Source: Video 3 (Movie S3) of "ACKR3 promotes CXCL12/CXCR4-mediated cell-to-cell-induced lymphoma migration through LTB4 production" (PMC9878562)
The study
The authors use VAL cells, a human diffuse large B-cell lymphoma line, to test how the atypical chemokine receptor ACKR3 affects migration in response to the chemokine CXCL12. They compare wild-type cells (VAL-wt) with cells in which ACKR3 is deleted (VAL-ko); VAL-ko carry CFP so the two can be told apart.

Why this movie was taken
It belongs to the 3D migration assay. A mixture of VAL-wt and VAL-ko (1:1 in the paper) was embedded in collagen in a chemotaxis slide; a day later CXCL12 was added to one side reservoir. Cyan is presumably CFP (VAL-ko); magenta-only cells are presumably VAL-wt, but the magenta label is not stated. Pink lines are computed tracks; numbered red circles mark cells of interest, which for S3 are VAL-wt. The gradient direction in this view is not given. Single panel; printed clock 0:04 to 4:28 h, about 2 min per frame. Scale bar 50 µm.

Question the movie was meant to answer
How do individual cells move over several hours, and is there any relation between one cell's path and its neighbours' positions?

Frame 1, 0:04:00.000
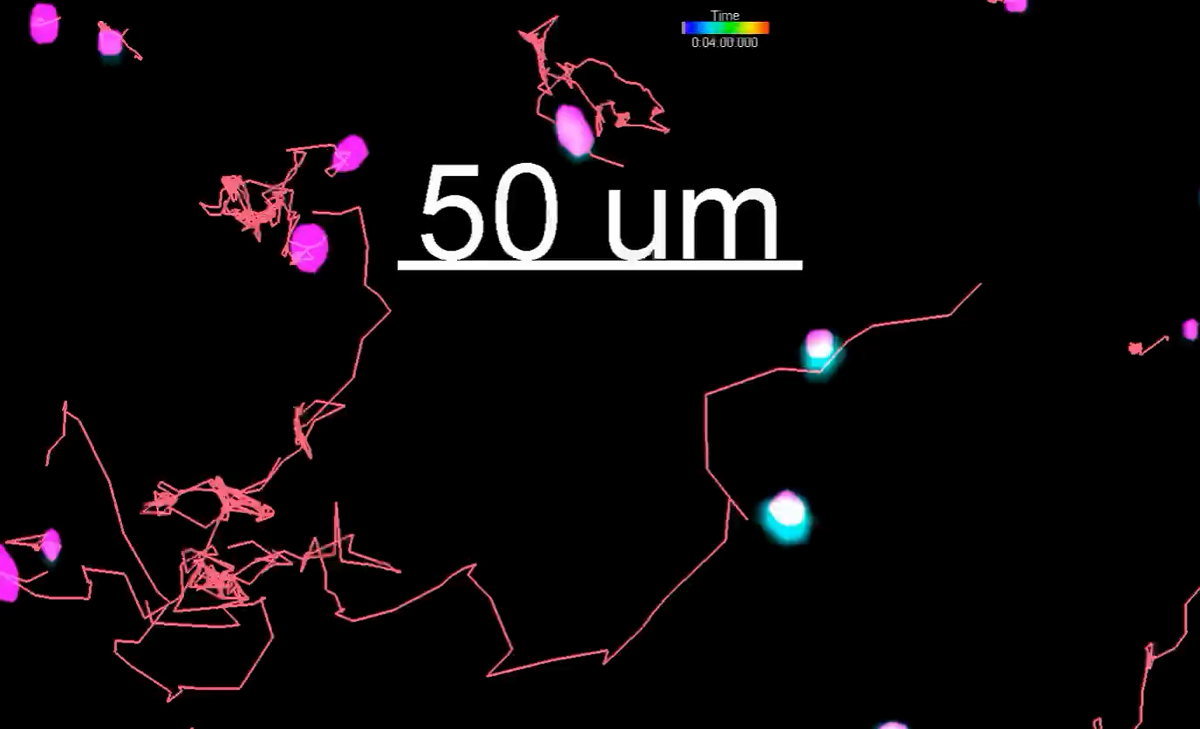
These are human B-lymphoma cells suspended in a collagen mesh, where they must squeeze between fibres instead of crawling on a flat surface. In other work, CXCL12 drives such movement through CXCR4, which signals to actin and polarises the cell. ACKR3 mainly binds and internalises CXCL12, so it can reshape the local chemokine supply and, in principle, influence neighbours as well. Mixing VAL-wt with ACKR3-deleted cells puts both in the same matrix and gradient, testing whether a cell's path depends on its own receptor or on who is nearby.

At the start the cells are sparse and mostly separate, so any early influence between them would more likely travel through soluble factors or the matrix than through contact. Two cells near the centre carry strong CFP and are presumably VAL-ko; several magenta-only cells are presumably VAL-wt, and the elongated upper cell, with only a faint CFP rim, is ambiguous. Most cells are compact, and a single frame cannot show which are moving. The tracks already extend far from the cells, so they probably include later positions: tight knots alternate with long runs, suggesting local probing broken by persistent migration. They share no obvious direction, and the gradient's orientation is unknown.

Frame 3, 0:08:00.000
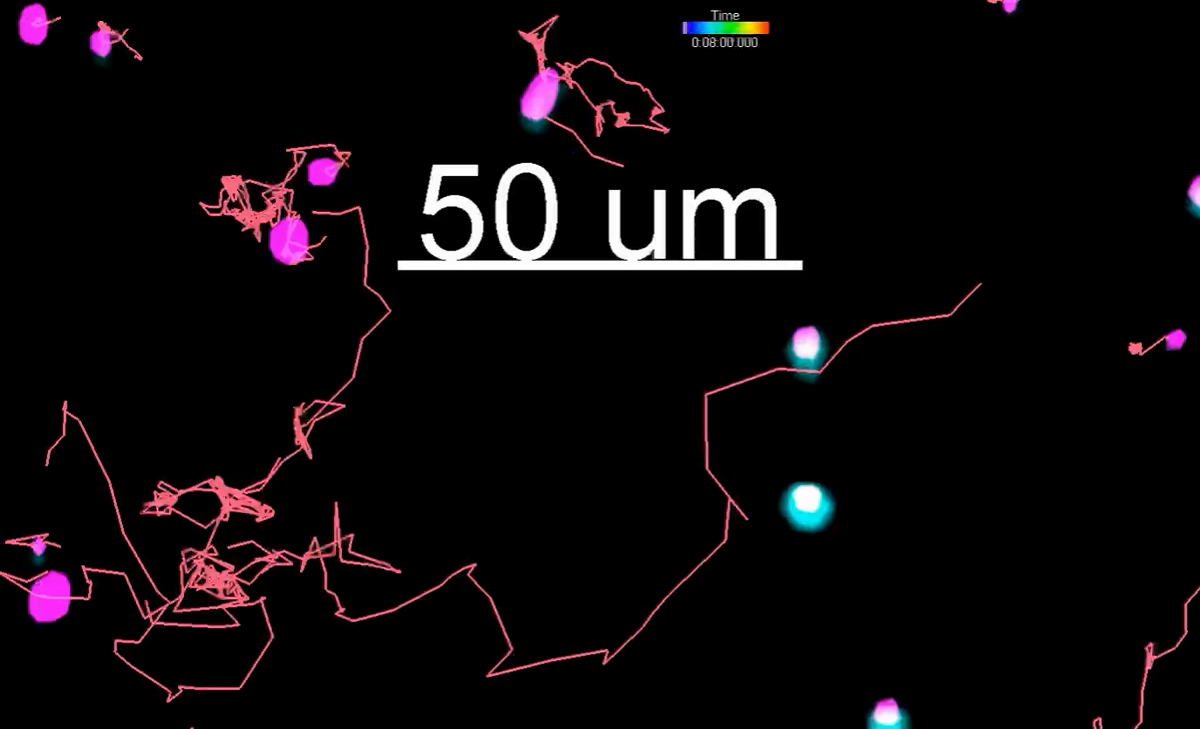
The cells are migrating individually, each making short steps in its own direction, as expected of amoeboid movement through mesh pores. The elongated cell moves about 6 µm in 4 min, with its larger step first, then turns and swings its long axis round, so actin polarity is probably being re-established along a new path. A CFP-negative cell, presumably VAL-wt, enters from the left and travels the opposite way, while the central, rounder CFP-positive cells shift only 2 to 3 µm net; the upper one steps out and nearly back, more like probing than persistent migration.

The two neighbouring CFP-negative cells draw a few micrometres closer without touching, too little to suggest attraction. Opposed headings give no sign yet of a shared CXCL12 response. Several cells advance along lines already drawn, supporting the idea that tracks include future positions. CFP lies on the same side of each positive cell whatever its heading, so that offset is probably optical, not front-rear polarity.

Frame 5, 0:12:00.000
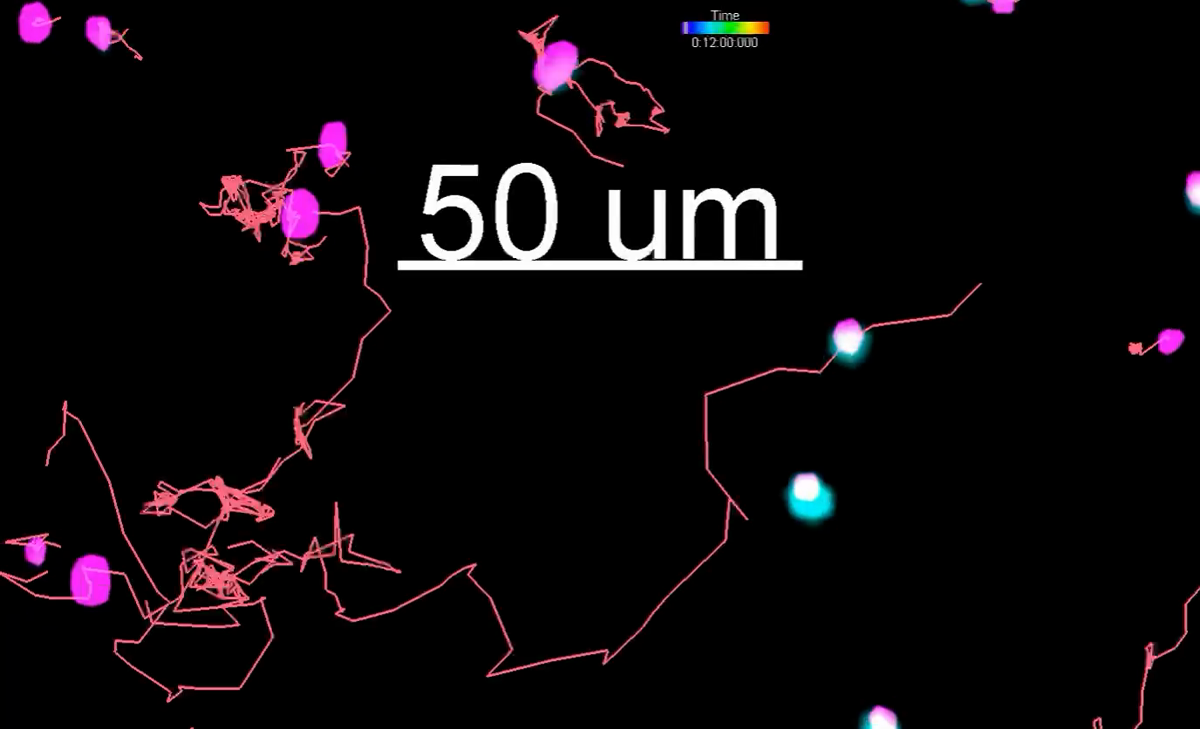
The cells are migrating in bursts: a step of several micrometres within one 2 min interval, then a slowdown or turn. This suggests each cell repeatedly finds a passable pore, pulls its body through and repolarises. The upper central CFP-positive cell, which I described as probing, now advances about 5 µm, then nearly pauses, so presumed VAL-ko cells can also make sizeable steps. Its CFP-positive neighbour shifts only about 1 µm. The lower-left CFP-negative cell also steps 5 µm, then turns. The elongated cell stretches along its new path, then partly retracts and shortens, as if that advance failed to hold.

The CFP-negative pair moves almost in sequence: the leader shifts first, the other follows 2 min later in a similar direction, restoring a gap of about 9 to 10 µm between centres. Following is possible, but one step could equally be chance or a shared matrix path. Headings across the field still vary, so a common CXCL12 response remains unproven.

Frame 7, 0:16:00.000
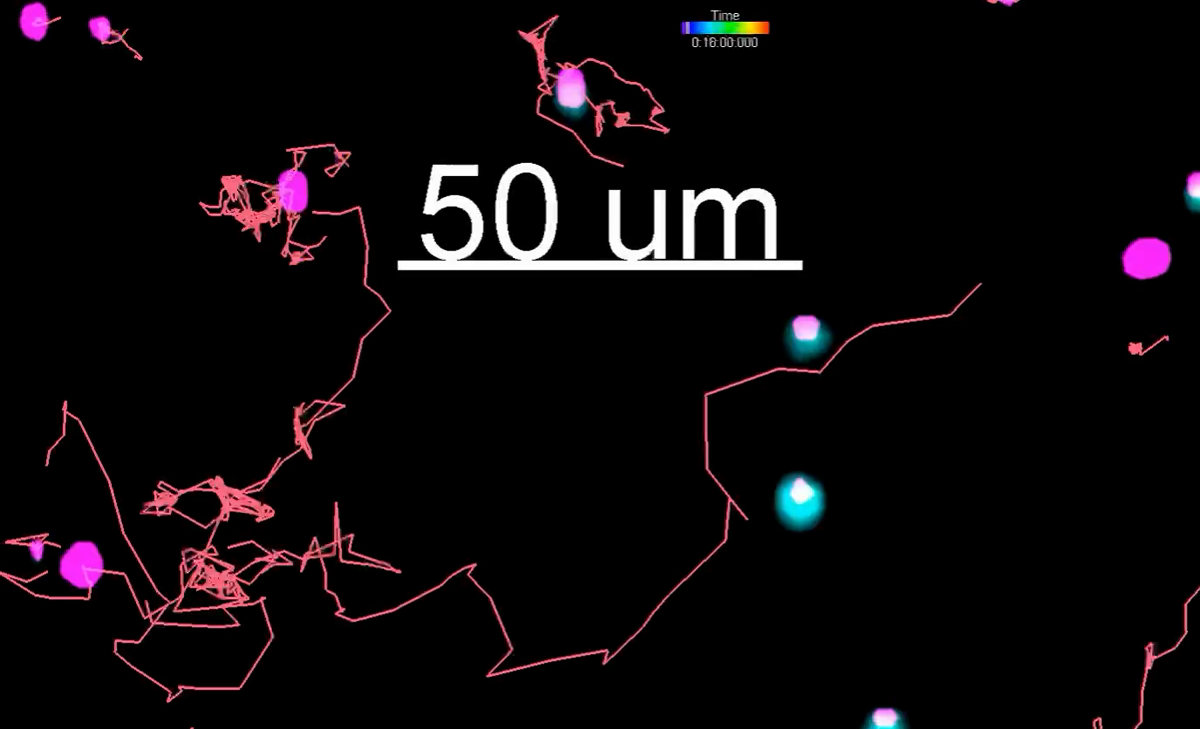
The cells are exploring the collagen in depth as well as within the view. A large CFP-negative cell appears near the right side within one 2 min interval, while a smaller one about 11 µm away disappears. Given their size difference, these are more likely two cells moving through the imaged depth than one fast cell, though one long step is possible.

The upper central CFP-positive cell pushes on about 2 µm, then reverses by roughly 6 µm within 2 min and ends close to where it was at 0:08. This presumed VAL-ko cell can therefore abandon a leading edge and repolarise quickly. It ends off the line it seemed to follow, so that track may not be its own. Its lower neighbour barely moves. The elongated cell rounds up, then lengthens along a new heading, probably repolarising.

In the CFP-negative pair, the upper cell moves about 6 µm while the lower nearly stays; then only one is distinguishable. Departure in depth or overlap could explain this, so neither contact nor attraction is shown.

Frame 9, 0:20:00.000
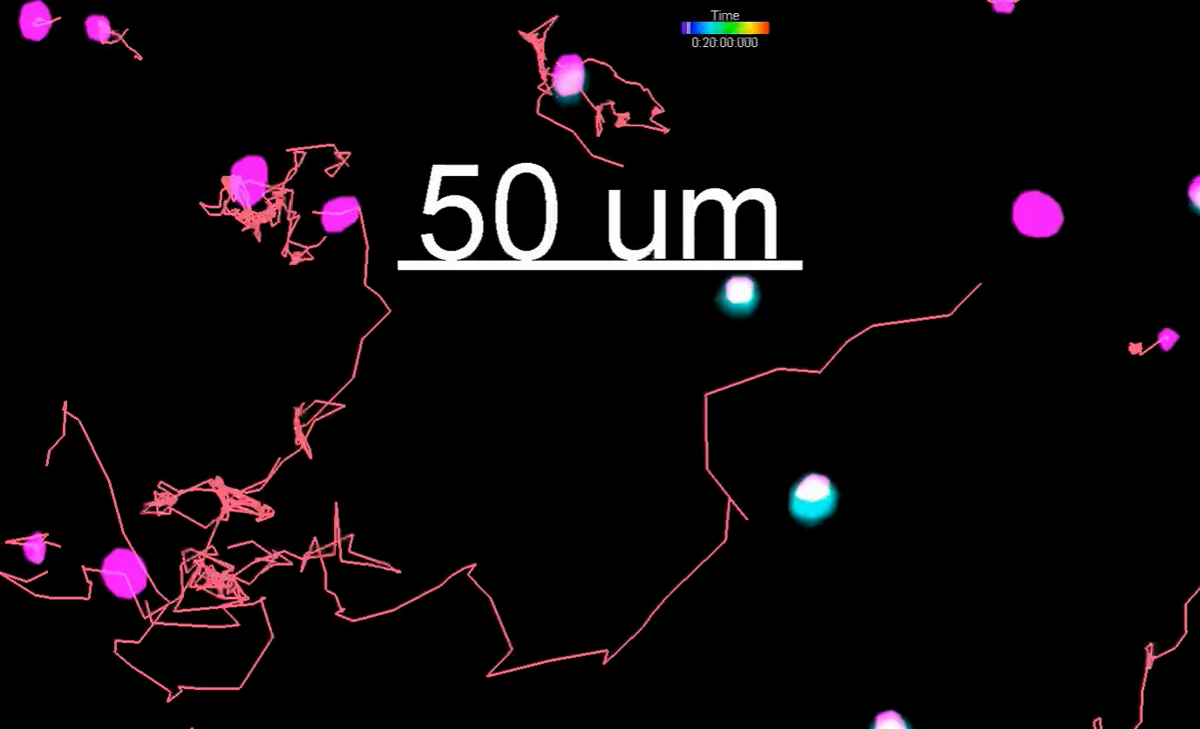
The cells keep alternating pauses with sudden advances. The upper central CFP-positive cell, presumably VAL-ko, shifts less than 1 µm over the first 2 min, then jumps about 10 µm. The large CFP-negative cell to its right, presumably VAL-wt, moves about 4 µm, then about 11 µm. Steps this long suggest actomyosin contraction driving the body through an open matrix path.

Both long steps fall in the same interval and point nearly the same way. The lower CFP-positive cell barely moves and the lower-left CFP-negative cell steps 5 µm a different way, so this is not field drift. A shared cue is possible, but two cells could match by chance. The small CFP-negative cell that had faded at 0:16 returns at the same place while the large one is about 22 µm away, so these are two cells: the small one dipped out of the visible depth and the large one came into it.

The CFP-negative pair is distinguishable again: the second cell reappears about 6 µm from the first, and they separate to about 12 µm, heading opposite ways. Any closeness was brief and produced no lasting following. Its return as a small spot that enlarges fits emergence from depth or overlap.

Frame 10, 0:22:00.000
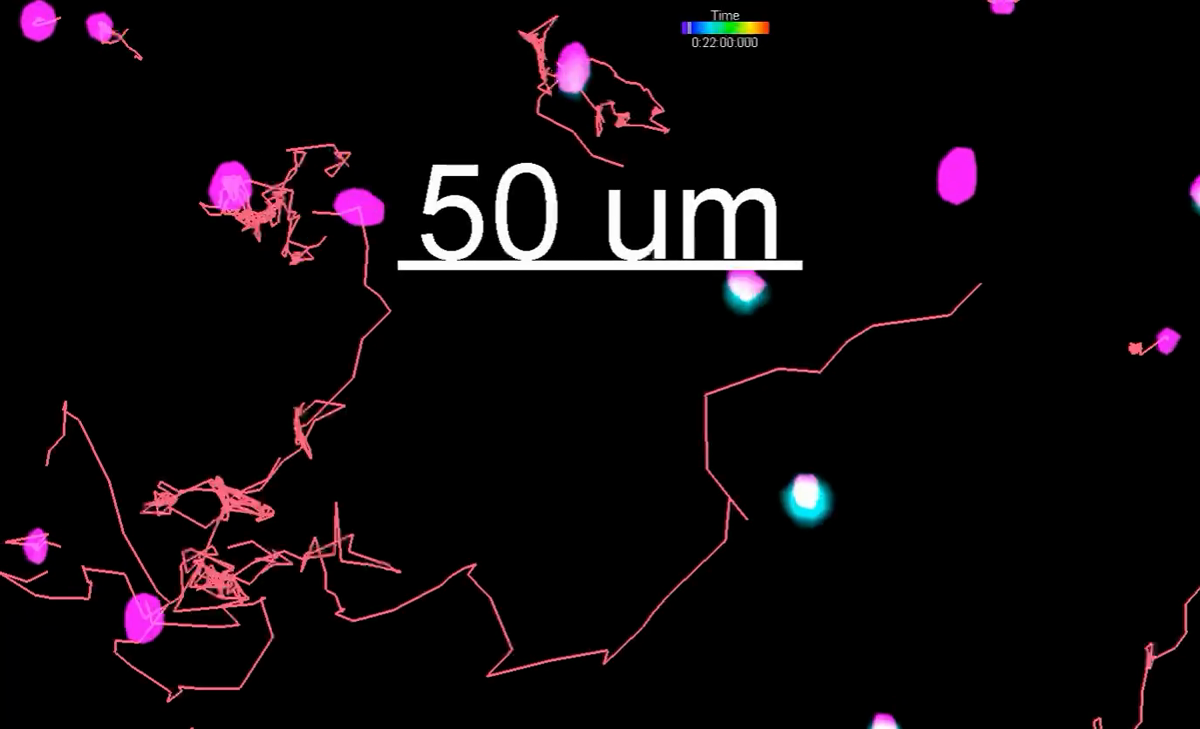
The large CFP-negative cell, presumably VAL-wt, is now in a persistent run: it makes a second straight-line displacement of about 11 µm in 2 min, within the range reported for fast amoeboid lymphocytes in collagen. It changes from nearly round to oval, with its long axis across the path rather than along it. It may be turning or being deformed by a matrix gap, so shape alone does not give its heading.

The upper central CFP-positive cell, which had jumped in the same interval, shifts only about 1 µm, as does its lower neighbour. The earlier match was therefore not sustained, which weakens the case for coordination, although a brief shared cue remains possible.

The CFP-negative pair keeps separating, from about 12 to 16 µm, as each cell moves roughly 2 µm away and the right-hand one lengthens along its path. The lower-left CFP-negative cell advances about 6 µm on another heading, again suggesting independent migration.

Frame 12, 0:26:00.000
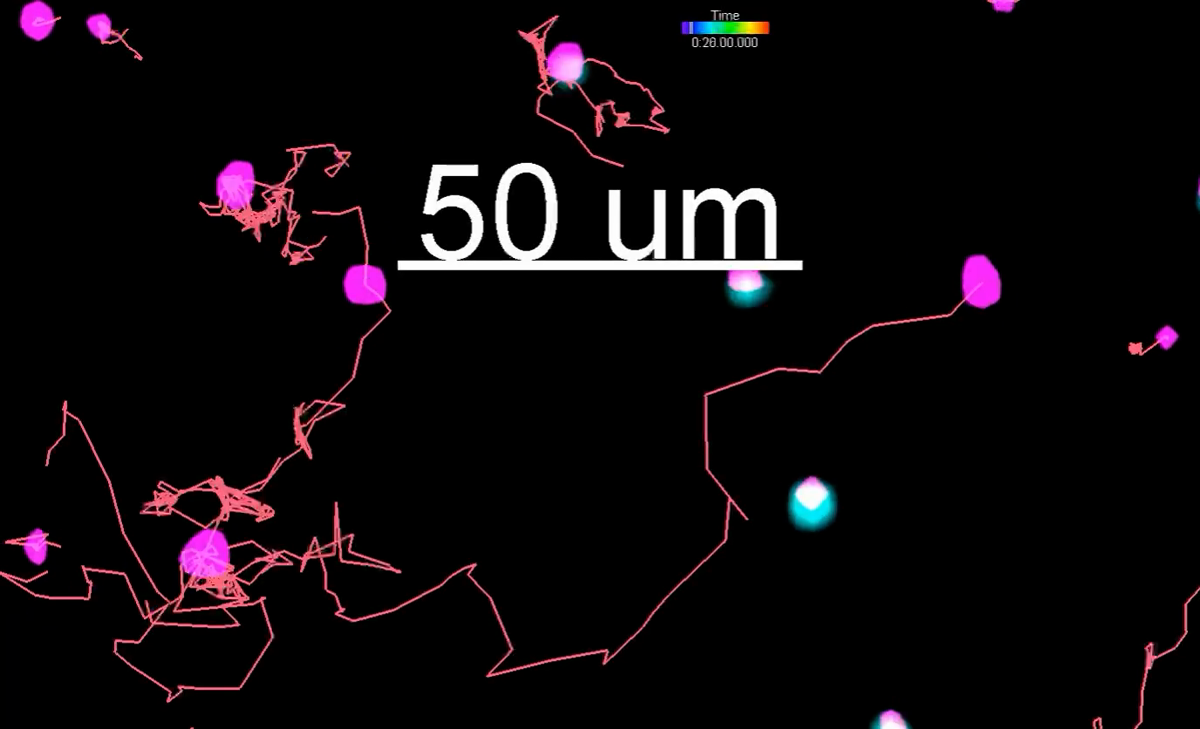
The presumed VAL-wt cells are making the largest moves, by stretching, pulling forward and turning. The lower-left cell shows the cycle: it advances about 5 µm while lengthening along its path, then another 6 to 7 µm as it rounds up, as expected if a leading protrusion takes hold and actomyosin contraction brings up the rear.

The large CFP-negative cell slows to about 2.5 µm, then moves about 12 µm in 2 min, so its run was less persistent than I suggested. This new heading lies close to the long axis it had at 0:22, so that shape may have foreshadowed a turn.

In the former pair, the right-hand cell turns and advances about 5 µm twice, while its partner wavers by 1 to 2 µm; they are now about 20 µm apart. It moves nearly parallel to the distant large cell, but the lower-left cell heads roughly opposite, so no common response is evident. The two central CFP-positive cells shift about 1 µm or less, too few cells to suggest a genotype effect.

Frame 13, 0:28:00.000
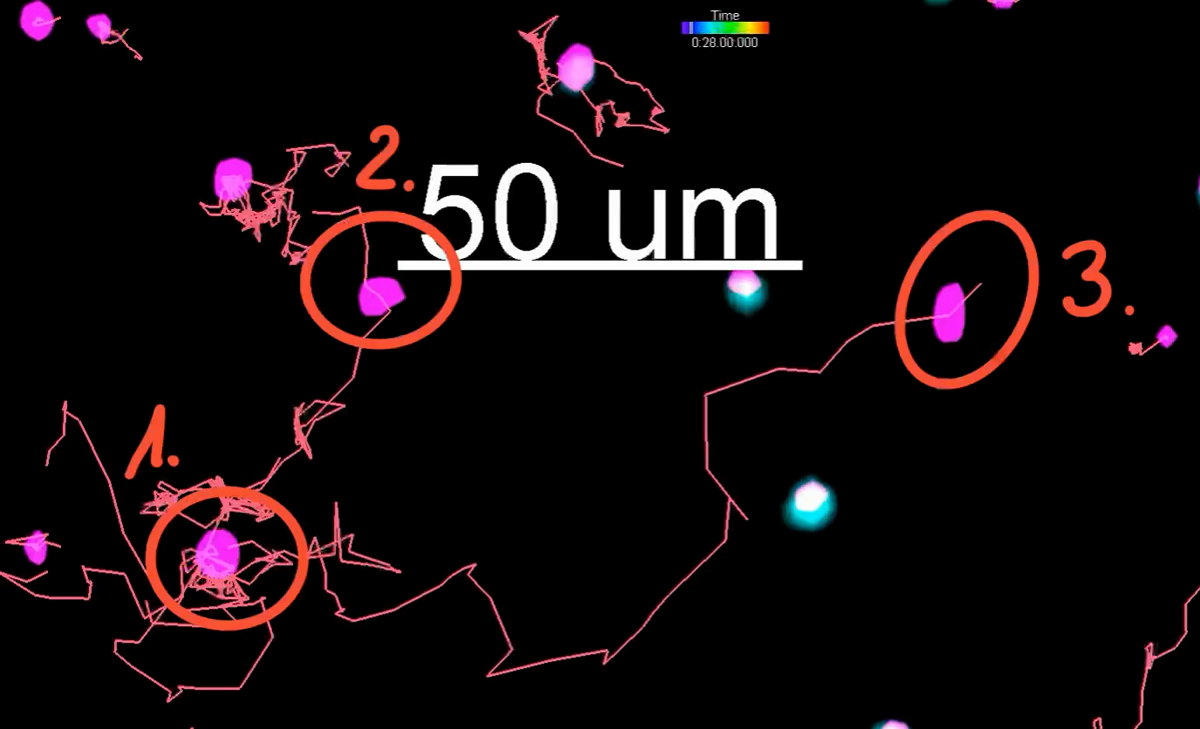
The three circled CFP-negative cells, presumably VAL-wt, are still moving separately. Cell 3, the large cell followed earlier, turns and advances about 5.6 µm as it narrows, with its long axis still oblique to its path; it is probably squeezing through a gap or repolarising. Cell 2, from the former pair, moves only about 2.5 µm and forms a blunt point on its leading side, consistent with a new protrusion. Cell 1, at lower left, shifts about 1.5 µm. Cells 2 and 3 no longer run parallel: each now steps toward the other's side, so the gap between them falls from about 76 to 71 µm.

Cell 3's step brings it nearer cell 1, but about 95 µm still separates them, and cell 2 is about 38 µm from cell 1. One step cannot show attraction, although the drawn tracks from both lead toward cell 1's area, which is worth testing. Cell 3's track starts at its 0:26 position, so the preceding 12 µm jump is less certain to be the same cell. The two central CFP-positive cells barely move.

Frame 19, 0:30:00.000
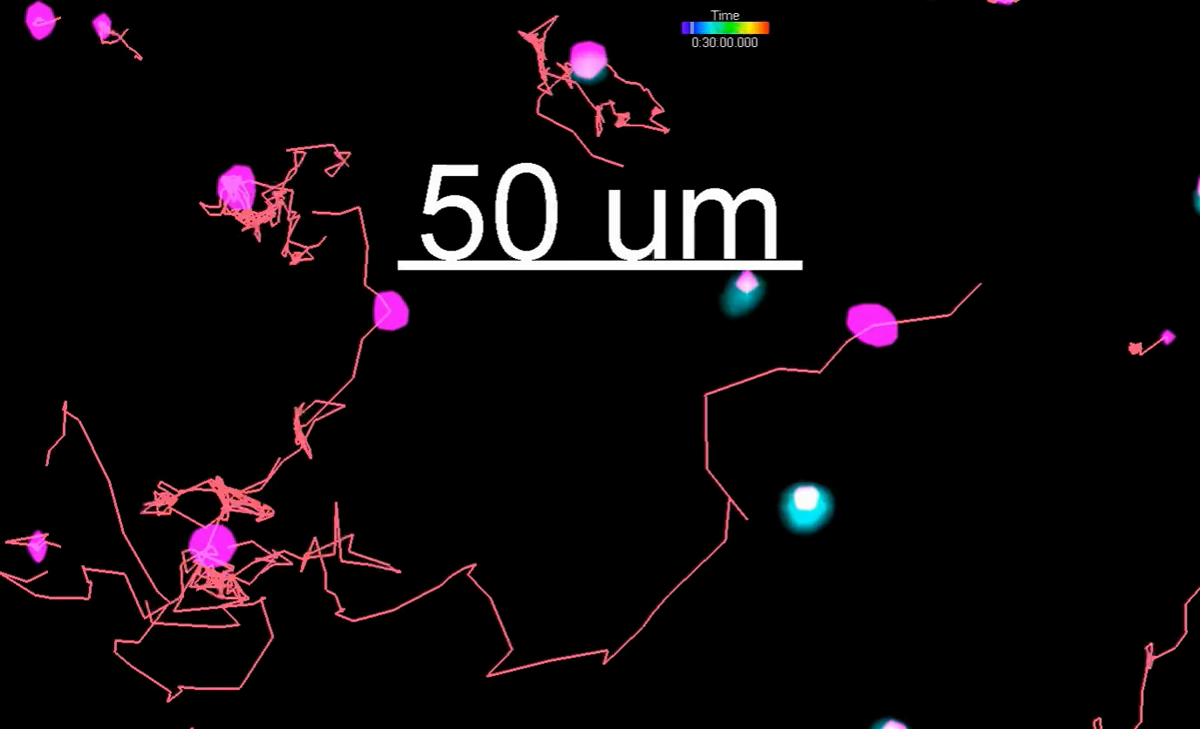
Cell 3, presumably VAL-wt, makes another fast advance, about 9.6 µm in 2 min, while cells 1 and 2 hardly travel. Narrow and set across its path at 0:28, it is now broader, with its long axis nearer its direction of travel. That fits a cell clearing a tight gap and re-expanding, with actomyosin contraction probably pushing the body through, although repolarisation or rotation would look similar.

Cell 2 moves only about 2 µm and rounds up, its blunt point gone, so that protrusion gave little advance. Cell 1 shifts about 1 µm and also rounds.

Cell 3's gap to cell 1 falls from about 95 to 86 µm, but the same step brings it to about 16 µm from the upper central CFP-positive cell, presumably VAL-ko, so the heading does not single out cell 1 as a target. That CFP-positive cell barely shifts sideways, yet dims and elongates as its magenta signal shrinks, probably deforming or moving in depth; its stillness in this view may hide movement.

